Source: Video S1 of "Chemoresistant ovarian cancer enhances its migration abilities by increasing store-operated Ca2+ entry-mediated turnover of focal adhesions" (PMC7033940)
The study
The authors compare the human ovarian carcinoma line IGROV1 with sublines selected for resistance to cisplatin or to SR-T100, and study focal adhesions, cell migration and store-operated calcium entry in them.

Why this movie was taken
It shows the parental, non-resistant cells (IGROV1-WT), with no drug or inhibitor mentioned, as the reference for matching movies of the resistant sublines. Cells were transiently transfected with EGFP-tagged vinculin, a focal adhesion protein, and filmed live about 40 h later by total internal reflection fluorescence microscopy (TIRFM), which shows only fluorescence close to the membrane (about 200 nm). Single grey-scale panel; bright signal is EGFP-vinculin. Stated timing is one image every 30 s for 1 h (120 frames). The printed clock runs only from 00:00.000 to about 00:11.900, with overprinted digits, and probably shows playback time. The scale bar label is overprinted and unreadable.

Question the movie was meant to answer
How do vinculin-labelled focal adhesions in parental cells behave over an hour?

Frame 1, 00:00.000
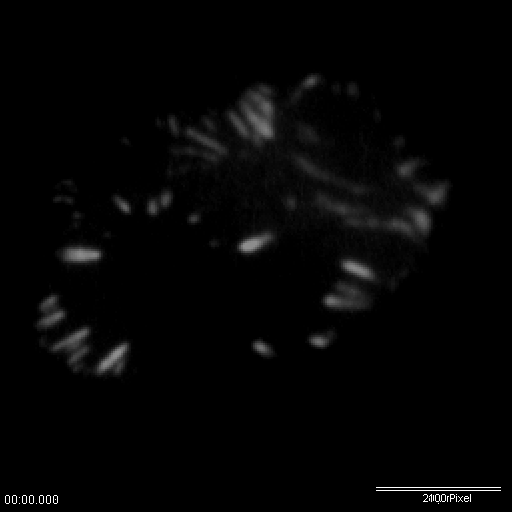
IGROV1 cells grip their substrate through focal adhesions: integrins bind matrix outside, talin links them to actin inside, and vinculin reinforces that link when tension opens binding sites in talin. In migrating cells generally, small adhesions form under advancing protrusions, elongate along stress fibres as myosin pulls, then disassemble or slide inward as the edge moves on or retracts. EGFP-vinculin here reports where such plaques hold the basal membrane, and the hour of filming asks how long the parental cell's adhesions last and how they turn over, as the baseline for the resistant sublines.

At the start, the cell is already spread and anchored mainly around its rim. Most plaques are elongated, and many point roughly inward from the edge, as expected of mature adhesions under actomyosin pull. They are grouped in sets of parallel plaques, with few across the large central area. Small, faint spots at the margin may be nascent or dissolving adhesions; one frame cannot tell which. Long, dim, slightly curved bands under one lobe could be vinculin along stress fibres or older, stretched adhesions. The cell outline is unlabelled, so this is probably one cell, but two touching cells cannot be excluded, and the direction of migration is not yet readable.

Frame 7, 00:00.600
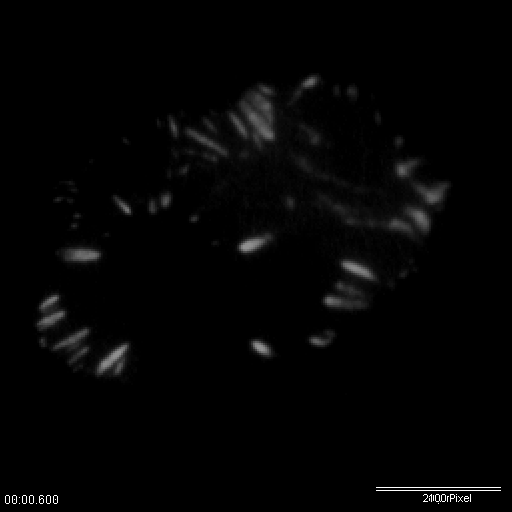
Over roughly three minutes (six 30 s intervals), the cell keeps its grip: nearly all the large plaques around the rim stay in place with the same orientation. Vinculin molecules generally exchange in seconds to minutes, so these adhesions probably persist as loaded structures while their components turn over.

Vinculin is nevertheless leaving some sites, strong as well as weak. The wide plaque at the end opposite the broad lobe, one of the brightest at the start, loses about a quarter of its signal, mostly toward its outer end. The long bands beneath the lobe fade in place, while nearby compact plaques remain bright, so uniform bleaching is an unlikely explanation. Vinculin may be leaving low-tension or ageing attachments, or the bands may be lifting out of the TIRF zone; slight sharpening of focus could contribute. One small adhesion at the lobe's lower margin thins into a hook, suggesting partial disassembly, while its isolated neighbour becomes brighter. Faint dots become clearer along the lobe's outer edge, possibly nascent adhesions, though sharper focus could reveal existing ones. The lobe-tip plaques lie very slightly farther inward, too little yet to call sliding, and migration direction remains unreadable.

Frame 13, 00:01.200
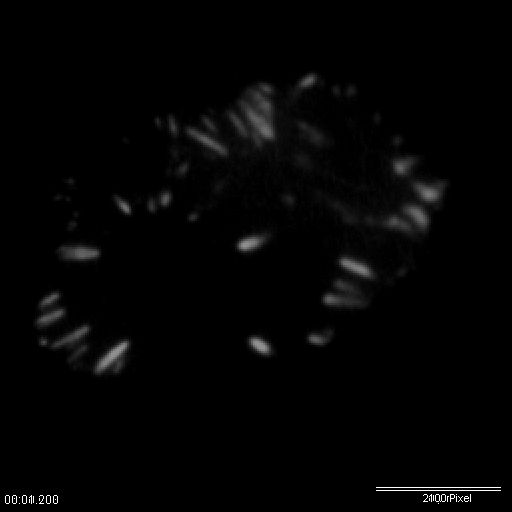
Over another three minutes or so, the cell keeps most of its anchors while vinculin leaves some structures and builds up at others. The upper long band beneath the broad lobe has nearly gone, leaving short patches, and the inner part of the lower band fades while its end near the rim persists. This stepwise dimming in place, without obvious retraction, suggests that vinculin is dissociating as local tension or talin binding falls; lifting of the membrane out of the TIRF zone remains possible. Thin streaks beside a long plaque on the upper rim disappear, the hooked adhesion's tail dims, and the wide plaque opposite the lobe keeps fading.

The isolated lower-margin plaque and the upper plaques at the lobe tip brighten over the same minutes, so the cell is reinforcing some sites as others fail. The lobe-tip plaques also creep inward, by more than any shift of the anchors opposite, which suggests slow sliding or inner-end growth under actomyosin pull. The faint dots along the lobe's outer edge weaken rather than growing, so they give no support to the idea that they were nascent adhesions about to mature. The cell does not visibly migrate.

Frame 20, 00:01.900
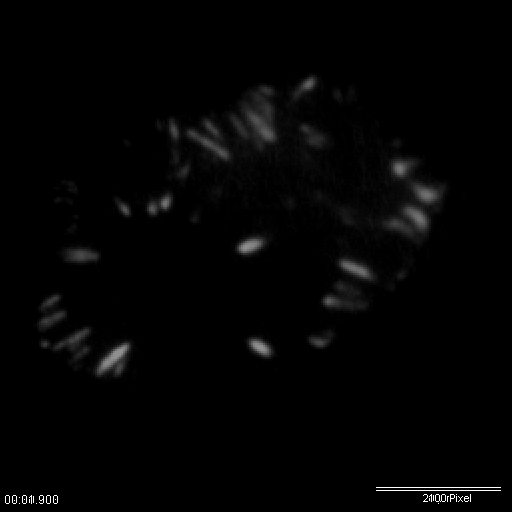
The cell is redistributing vinculin between neighbouring adhesions, losing it at some established plaques and adding it at others. At the end opposite the broad lobe, the wide rim plaque continues to dim, now well below half its starting signal, and its outer end shortens; the thin parallel plaques below it fade, while the thick plaque beside them stays bright. Bleaching may contribute but cannot easily explain such unequal loss. The hooked adhesion keeps weakening, and the most central bright plaque loses its faint tail and becomes more compact.

Gains occur at the same time. Along the concave upper margin, both members of a pair of small plaques brighten as a slender neighbour fades, and short streaks beside the long upper plaque strengthen. The uppermost lobe-tip plaque also keeps brightening. Probably actomyosin load is shifting among nearby sites, with vinculin joining where talin is stretched and leaving where tension drops, though local height changes could add to this.

The upper lobe-tip plaques continue to creep inward while the thick anchor opposite holds its place. The fading rim plaque has not slid inward, so retraction there is unproven.

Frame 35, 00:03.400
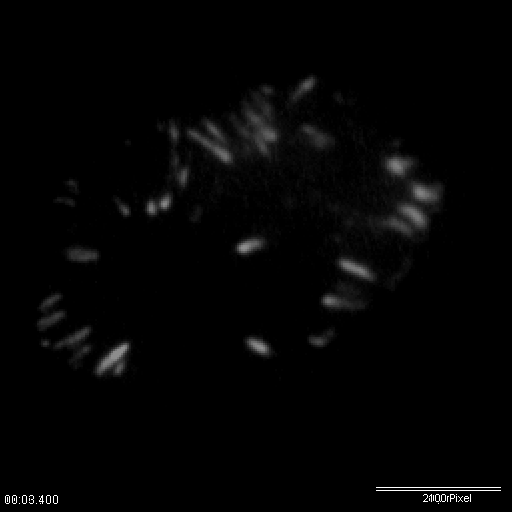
The cell is now remodelling individual adhesions from end to end over about 7.5 minutes, with vinculin tending to leave outer ends and persist or build up at inner ones. The wide plaque at the end opposite the broad lobe keeps fading while its inner end stays put. The low plaque beneath the lobe keeps a bright inner head as its outward tail and faint neighbour fade. On the upper rim, the long plaque extends slightly inward, and the broad plaque beside it splits into thinner streaks, one reaching further inward. This probably reflects adhesion components being added along contractile stress fibres and lost distally, though actin is not labelled.

The cell is also reinforcing selected sites. The uppermost lobe-tip plaque gains about a third in signal, making it about twice as bright as at the start, and a short streak beside the concave margin gradually brightens and lengthens. The lobe-tip plaques shift inward, most clearly the upper two, while the bright plaque below them barely moves, so stage drift cannot account for it; the loss of outer ends and gain of inner ends would move a plaque in the same way as sliding. Most anchors remain, and net migration is still not evident.

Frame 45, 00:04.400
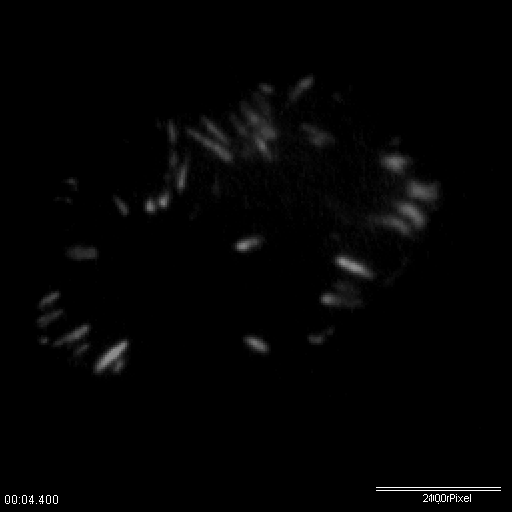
Over about five minutes the cell keeps its main anchors while sorting them further, with some plaques gaining or holding vinculin as weaker neighbours lose it. The long plaque near the lobe's lower side brightens and the thick one at the opposite end stays bright. The low plaque's head now dims along with its tail, the hooked adhesion is reduced to two faint pieces, and the wide opposite-end plaque keeps fading without sliding inward. Display brightness appears to be reset to the brightest plaques in each frame, so only differences between plaques are informative; those unequal losses still point to local disassembly.

Along the upper rim, the broad plaque's bright inner head fades as a slender streak just inward of it strengthens, and the streak beside the concave margin grows longer and thinner. Vinculin is probably following tension along individual actin bundles, which are unlabelled here.

Plaques across the cell, including the lobe tip, shift together by a similar amount, which fits stage drift, so the inward creep at the lobe tip pauses in this interval. The cell is remodelling its grip without evident migration.

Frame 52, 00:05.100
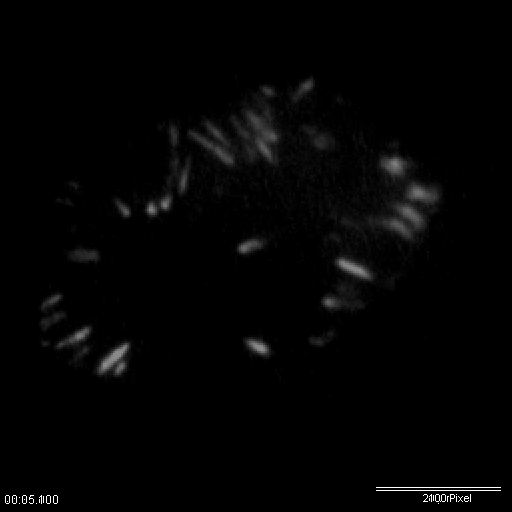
The cell is still exchanging strong and weak adhesions within a largely unchanged layout, and over about 3.5 minutes some sites gain vinculin as others lose it. The isolated plaque on the lower margin brightens, mainly late in the interval, and the small plaque beside the thick anchor opposite the lobe becomes more distinct. Meanwhile the most central plaque gradually loses its bright end, so even a compact adhesion that had held its vinculin can weaken. Slightly sharper focus may help the gains, but cannot easily explain these opposite changes.

Disassembly continues at sites already failing: the hooked adhesion is nearly gone, the low plaque's head dims further, and a diffuse patch on the lobe's upper side shrinks. Next to the thick anchor, the neighbouring plaque brightens at its inner end as its outer tail thins, supporting the earlier inner-end bias. Probably talin-linked load is shifting between sites.

The inward creep at the lobe tip resumes: all its plaques move a little toward the cell centre, while the thick anchor and the isolated plaque keep their places apart from stage drift. The cell shows no clear migration.

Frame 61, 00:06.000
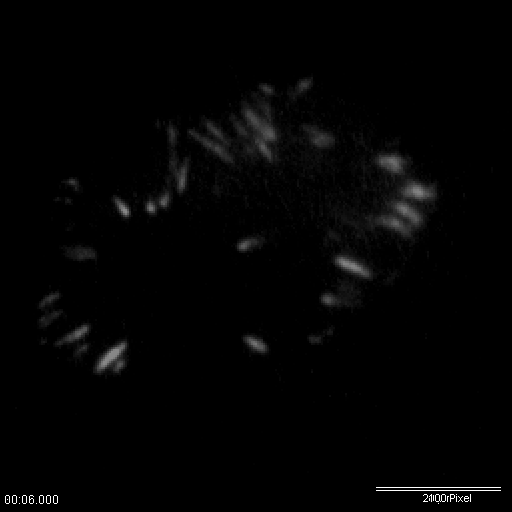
The cell keeps redistributing vinculin between adhesions within a largely unchanged layout over about 4.5 minutes, and some of its recent gains prove short-lived. The isolated lower-margin plaque and the small plaque beside the thick anchor both dim again, so the strengthening I described earlier was at best transient, and focus may have contributed. The most central plaque declines steadily, its outward tail fading faster than its inner head, while the hooked adhesion breaks into faint dots. Both look like continuing disassembly.

Other sites gain over the same minutes: the small plaque along the concave margin gradually brightens and lengthens as its two compact neighbours weaken. The diffuse patch on the lobe's upper side also recovers somewhat, so its earlier shrinkage was not simple disassembly; renewed vinculin binding or closer membrane contact could explain it. The lobe-tip plaques continue to shift inward slightly, mainly through their inner ends, while the nearby long plaque does not; the movement is small here and the cell shows no clear migration.

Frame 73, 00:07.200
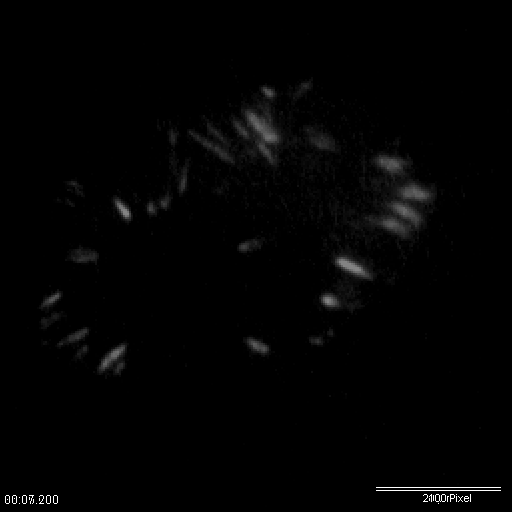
The cell is now rebuilding one failing adhesion while weakening an established anchor, over about 6 minutes. The low plaque beneath the lobe, which I had described as disassembling, regains vinculin at its inner head and becomes compact and bright as its outward haze fades. Disassembly there was therefore partial and reversible, probably because renewed tension on the surviving inner end reopened vinculin-binding sites in talin.

At the opposite end, the thick anchor loses about 40% of its signal and some of its outer end, while a small plaque farther along that rim sharpens and brightens as its neighbour fades. The plaque at the concave margin stays bright as its two compact neighbours dim, and the central plaque keeps declining. Bleaching may add to the losses, but not to these gains.

The lobe-tip plaques edge inward while most others shift slightly the opposite way, so uniform drift does not fit. Their slow inward movement therefore continues, perhaps under actomyosin pull, though the cell still shows no clear migration.

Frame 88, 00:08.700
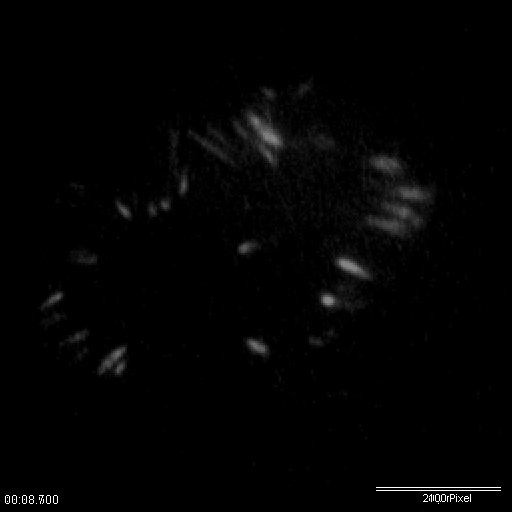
The cell is now concentrating vinculin at the inner ends of several adhesions while weaker plaques keep fading, over about 7.5 minutes. The central plaque, which I had described as steadily disassembling, first dims further, then regains a compact, brighter inner head as its tail disappears. Like the low plaque before it, it was only partly dismantled, so a surviving core can recover, probably by reloading talin. The broad upper-rim plaque also brightens toward its inner end, and the streak beside the concave margin condenses at its inner end.

Losses continue elsewhere: the plaque that had been gaining at the concave margin dims and thins, and the diffuse patch on the lobe's upper side fades again, so both gains were temporary. The lobe-tip plaques gradually lose signal; the uppermost shifts inward and the lowest extends inward, while the nearby long plaque barely moves. This further supports slow local sliding or inner-end growth under actomyosin pull, though retraction of the unlabelled edge cannot be confirmed.

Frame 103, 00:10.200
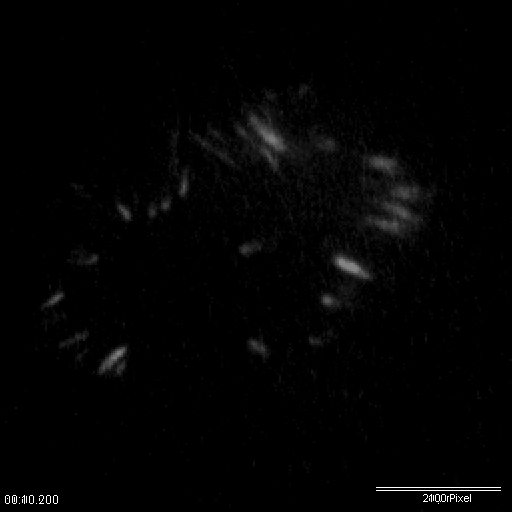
The cell is losing vinculin from several adhesions it had recently rebuilt, while a few strong anchors hold, over about 7.5 minutes. The low plaque beneath the lobe dims gradually in place, and the central plaque weakens again as its compact head becomes diffuse and its faint tail returns. Their recoveries were therefore temporary, and probably reflect fluctuating load on talin rather than lasting reinforcement. The isolated lower-margin plaque fades later in the interval and becomes ragged, and the broad upper-rim plaque dims too, so its recent gain near the inner end was not sustained.

Bleaching may contribute, but the long plaque beside the lobe remains among the brightest, and the thick anchor at the opposite end recovers slightly relative to its fading small neighbour. At the lobe tip, plaques dim further while both their outer and inner ends move inward, most clearly in the second plaque from the top. This fits sliding that accompanies disassembly, as seen when a burst of actomyosin traction dislodges adhesions in other cells (PMC11217342), though distal loss with inner-end growth would look the same. The broad upper-rim plaque also extends inward. The cell still shows no clear migration.

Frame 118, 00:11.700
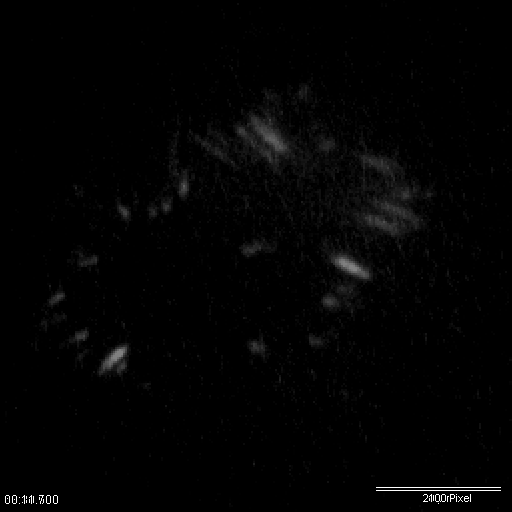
The cell ends the hour with the same few anchors holding while most other adhesions lose vinculin, over about 7.5 minutes. At the lobe tip all the plaques dim gradually and keep moving inward, and the uppermost loses its bright core and becomes a thin streak reaching inward. The low plaque beneath the lobe fades early as a faint patch reappears just outward of it, and the isolated lower-margin plaque stays weak. The long plaque beside the lobe remains the brightest with the thick anchor opposite, which regains some signal. Because display brightness is reset to the brightest plaques in each frame, this shows that they outlast the others, not that they lose nothing; bleaching shared by all plaques cannot explain the difference.

Some sites are still remodelling. One thin plaque near the thick anchor condenses late at its inner end, while its neighbour up the rim loses its outer end, again fitting distal disassembly. On the upper rim, a streak beside the broad plaque strengthens as the plaque dims, probably reflecting load shifting between parallel actin bundles.

Overall, this parental cell remodels adhesions within a persistent layout, with long-lived anchors, fluctuating weaker sites and lobe-tip adhesions that creep inward, but no clear migration.

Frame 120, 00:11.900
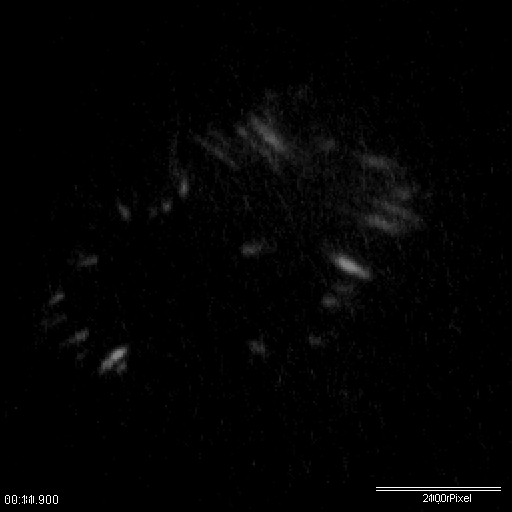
The cell keeps the same grip over this last minute (two 30 s intervals), with no anchor lost, none clearly newly formed and no visible migration. The long plaque beside the lobe and the thick anchor at the opposite end remain the brightest. Since vinculin molecules generally exchange within seconds to minutes, these sites are probably still loaded and replacing what they lose.

Weaker adhesions show no change beyond frame-to-frame flicker: the broad upper-rim plaque, the low plaque beneath the lobe and the small pair along the concave margin all stay dim. The thin plaque near the thick anchor keeps the signal it gained at its inner end, with only a faint, flickering outward tail, so that inner-end condensation has lasted to the end of the movie.

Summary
IGROV1 cells grip through focal adhesions, where vinculin reinforces talin-actin links under tension. Vinculin at a plaque reflects both assembly and, generally, load. The hour runs at roughly 5 min per printed clock second. Display brightness appears to be reset to the brightest plaques in each frame, so plaques can be compared with one another but absolute losses and bleaching cannot be measured.

The cell begins spread, with elongated plaques around its rim and long dim bands beneath a broad lobe. By about 10 min (00:01.900) most of the bands have faded and the wide plaque opposite the lobe, one of the brightest at first, has lost more than half its signal, while the isolated lower-margin plaque has brightened. By about 17 min (00:03.400) the uppermost lobe-tip plaque is about twice as bright as at the start. By about 25 min (00:05.100) a streak beside the concave margin, barely visible at the start, has grown. Between about 30 and 36 min (00:06.000 to 00:07.200) the thick anchor opposite the lobe weakens as the low plaque beneath the lobe refills, and by 43 min (00:08.700) the broad upper-rim plaque has regained vinculin too. Both regained plaques are weaker by the end (00:11.900), when the long plaque beside the lobe and the thick anchor are brightest. Lobe-tip plaques creep inward from the first minutes, faster in the second half as they dim. No advancing edge appears.

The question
Partly answered. In this parental cell, many adhesions persist for the hour in nearly fixed places while their vinculin content fluctuates. Some structures fade within minutes (bands and wide plaque, 00:00.000 to 00:01.900), some lose their outer ends first, and some strengthen for a time (uppermost lobe-tip plaque, 00:03.400; streak beside the concave margin, 00:05.100). Lobe-tip plaques shift inward by about a plaque length over the hour, with both outer and inner ends moving, while the long plaque beside them moves about a quarter as far (00:00.000 against 00:11.900), so drift cannot explain it. Molecular turnover rates, cell migration and differences from resistant cells cannot be judged from one outline-free cell.

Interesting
1. Lobe-tip adhesions creep inward while the thick anchor opposite stays put. The lobe may be slowly retracting under myosin pull, or plaques may be growing inward and dissolving distally. In other cells, bursts of traction make adhesions slide and disassemble (PMC11217342), which resembles the late faster, dimming phase. The shift is clear; its cause is uncertain. Imaging membrane and actin together, photobleaching marks across plaques and inhibiting myosin would separate these.

2. A partly dismantled plaque can refill: the low plaque's head fades, brightens from about 00:06.500, peaks near 00:08.000, then weakens. Remaining talin may serve as a scaffold that rebinds vinculin when tension returns. I am fairly confident of the recovery, because its neighbours did not brighten with it, but the mechanism is a guess. Talin and vinculin in two colours with a vinculin tension sensor would test it.

3. Neighbouring adhesions have different fates: the long plaque stays among the brightest as the low plaque beside it and the hooked one fade. Stress fibres may share load unequally, favouring some anchors. I am confident of the difference, less of its cause. Traction force microscopy, laser-cutting single fibres and paxillin imaging could test this.

